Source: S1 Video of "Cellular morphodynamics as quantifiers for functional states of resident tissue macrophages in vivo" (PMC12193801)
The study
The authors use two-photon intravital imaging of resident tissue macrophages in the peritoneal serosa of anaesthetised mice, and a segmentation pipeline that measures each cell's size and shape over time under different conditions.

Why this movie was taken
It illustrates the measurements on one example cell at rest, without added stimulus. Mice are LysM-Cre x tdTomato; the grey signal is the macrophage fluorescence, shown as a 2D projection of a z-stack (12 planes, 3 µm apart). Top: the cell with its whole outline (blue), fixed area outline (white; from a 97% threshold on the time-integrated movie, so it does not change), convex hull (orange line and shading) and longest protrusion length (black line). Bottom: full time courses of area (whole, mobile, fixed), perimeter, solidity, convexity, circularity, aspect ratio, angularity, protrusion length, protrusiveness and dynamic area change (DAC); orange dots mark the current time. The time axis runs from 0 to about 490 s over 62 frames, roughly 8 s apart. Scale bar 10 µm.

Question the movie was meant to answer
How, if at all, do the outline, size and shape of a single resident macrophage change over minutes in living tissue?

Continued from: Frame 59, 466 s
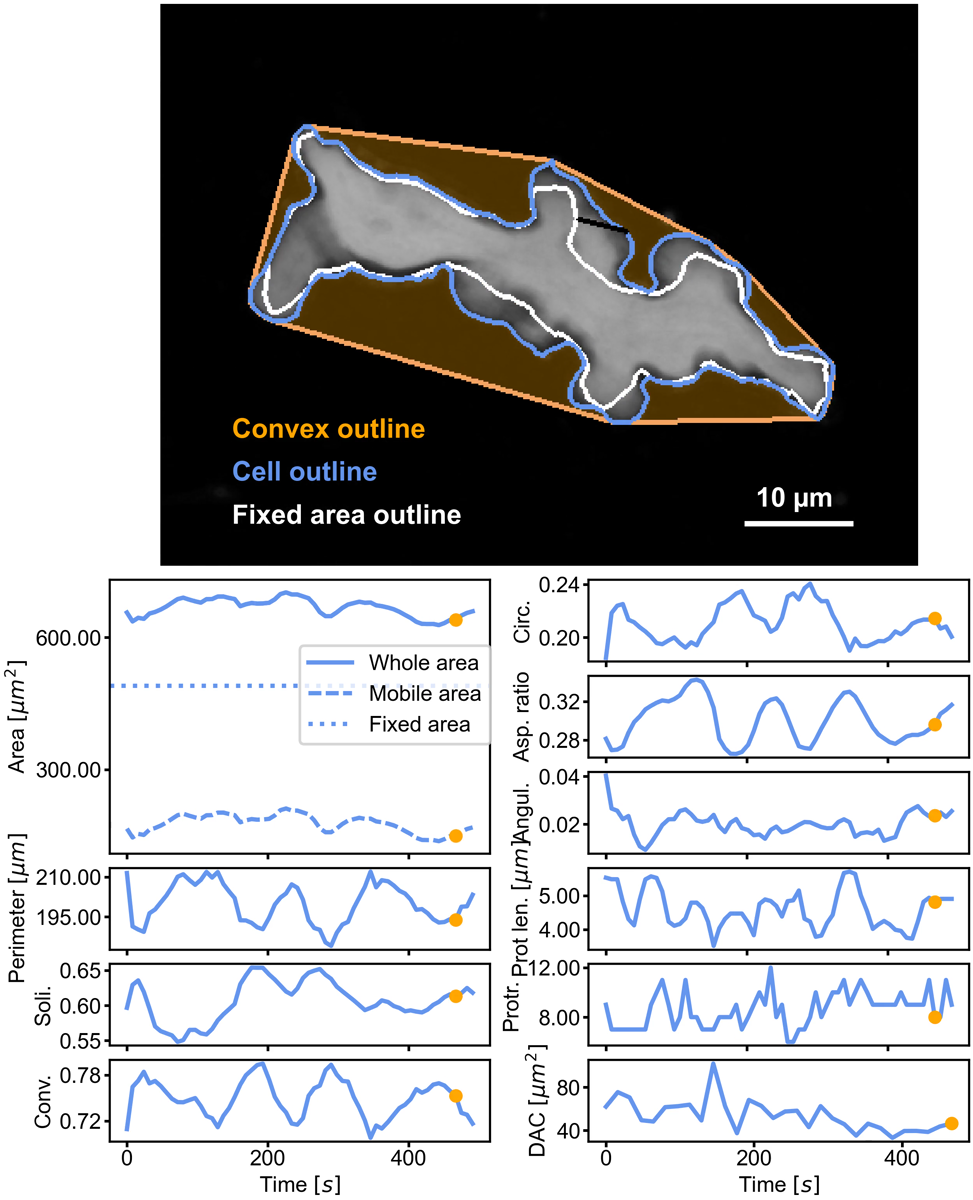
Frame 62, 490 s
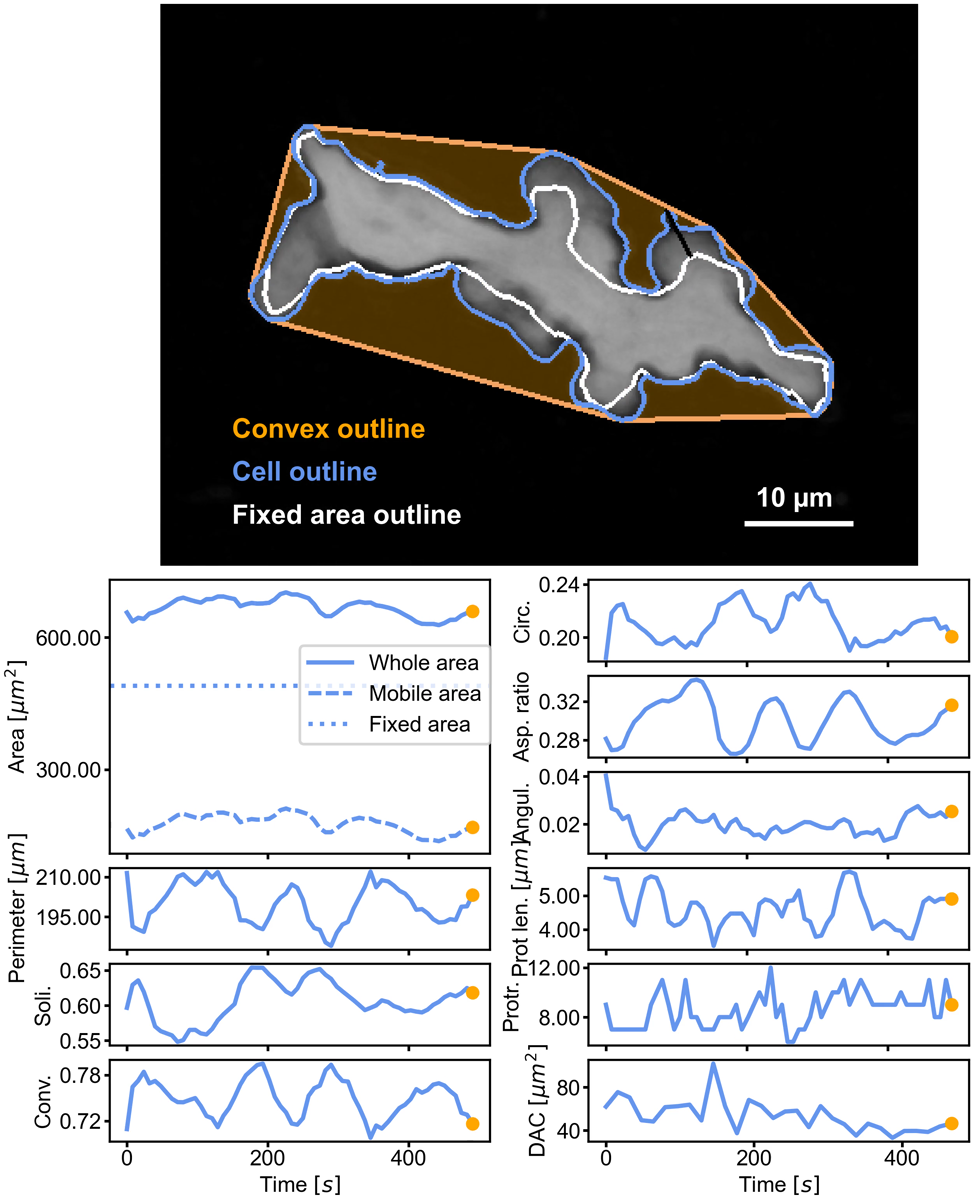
The macrophage keeps rebuilding its margin around the mid-flank bay, now on both sides of it, while its body stays in place. The mid-flank lobe's tip advances under 1 µm and broadens into a rounded dome by 474 s, then stops. Dim tdTomato fills the slope toward the basal knob, which recedes slightly and merges into it. This fits cytoplasm spreading sideways, by actin assembly or pressure.

The neighbouring lobe expands about 1 µm and sends out a thin, pointed process of about 2 µm by 474 s. The process persists and carries the longest protrusion (about 4.9 µm), but holds so little tdTomato that its true extent is uncertain.

Area recovers to about 660 µm², while perimeter reaches about 203 µm and convexity falls to about 0.72. The last DAC value, about 46 µm² for 466-482 s, is near 44 µm² in the step before, so regrowth proceeds without a burst of turnover. The cell ends near its starting footprint (about 658 µm²) with a rearranged margin: at rest it has repeatedly remodelled its reach without migrating.

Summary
This resident macrophage keeps its body in place and surveys its surroundings by remodelling the thin margin. A bright trunk persists beneath short, dim, tdTomato-filled lobes. Actin assembly, contraction and perhaps pressure-driven bulging probably move these lobes, but none was labelled. The cell lost a faint hook by 8 s, then pushed out its mid-flank lobe until 72 s, when solidity reached about 0.55. By 96 s that lobe had become broad and blunt, and through 161-209 s its growth switched between tip, near shoulder and far flank. The largest exchange of margin came at 145-161 s. The concave-flank bulge appeared from 56 s, and the foot and far tip repeatedly extended and withdrew. Footprint peaked near 704 µm² around 225 s. Many extensions then withdrew together by 289 s (about 650 µm²), regrew by 313 s, and withdrew again to about 628 µm² by 442 s. The cell rebuilt its margin around the mid-flank bay to end near its starting footprint, about 660 µm², without migrating.

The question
The outline and shape change continually, while size changes modestly. Total area stays within about 628-704 µm², whereas perimeter ranges from about 184 to 211 µm and solidity from about 0.55 to 0.65. Every 16 s the cell exchanges on average about 54 µm² of margin (DAC) for a net area change of only about 10 µm². This exchange slows from about 62 to 46 µm² between the first and second halves. Comparing 0, 96, 209, 313 and 490 s shows the same trunk with differently arranged lobes. The movie answers this clearly for lobes filled with tdTomato, over eight minutes in this cell. It answers only partly for thin processes, such as the hook at 0 s or the spike at 490 s, where threshold effects may mimic movement. The ragged skirt on one arm of the forked end from about 32 to 153 s is doubtful: it grew beside, and vanished with, a haze outside the cell. It covered up to about 26 µm², so it inflates early area and hull. The fixed area is constant by construction, but the persistent trunk independently supports stability. Mechanism, depth changes and typical behaviour remain unanswered.

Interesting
1. The cell's shape seems to fluctuate in waves: perimeter and aspect ratio peak near 120-130, 240 and 345 s. No regular clock is shown, because autocorrelation near 110-140 s is weak (about 0.1). Most of the aspect-ratio wave follows how far the mid-flank lobe, foot and far tip happen to reach. Cycling actin or contractility could still time them. Confidence is low. Longer, faster recordings of many cells, with an actin reporter and a static tissue marker, could test it.

2. The cell reuses protrusion sites. The mid-flank lobe, concave-flank bulge and foot repeatedly regrow, and the neighbouring lobe re-forms a pointed process at 490 s near its site at 0 s. Local adhesions, matrix gaps or lasting polarity could mark them. Confidence is high for reuse, low for cause. Labelling collagen and adhesion proteins, or perturbing integrins, could test it.

3. Growth at one site often accompanies withdrawal at another, limiting area change. The cell may share limited actin or membrane, but the joint retreats by 289 and 410 s show that balance is incomplete. Confidence is moderate for the pattern, low for competition. Cross-correlating edge velocities in 3D and locally photoactivating Rac could test it.

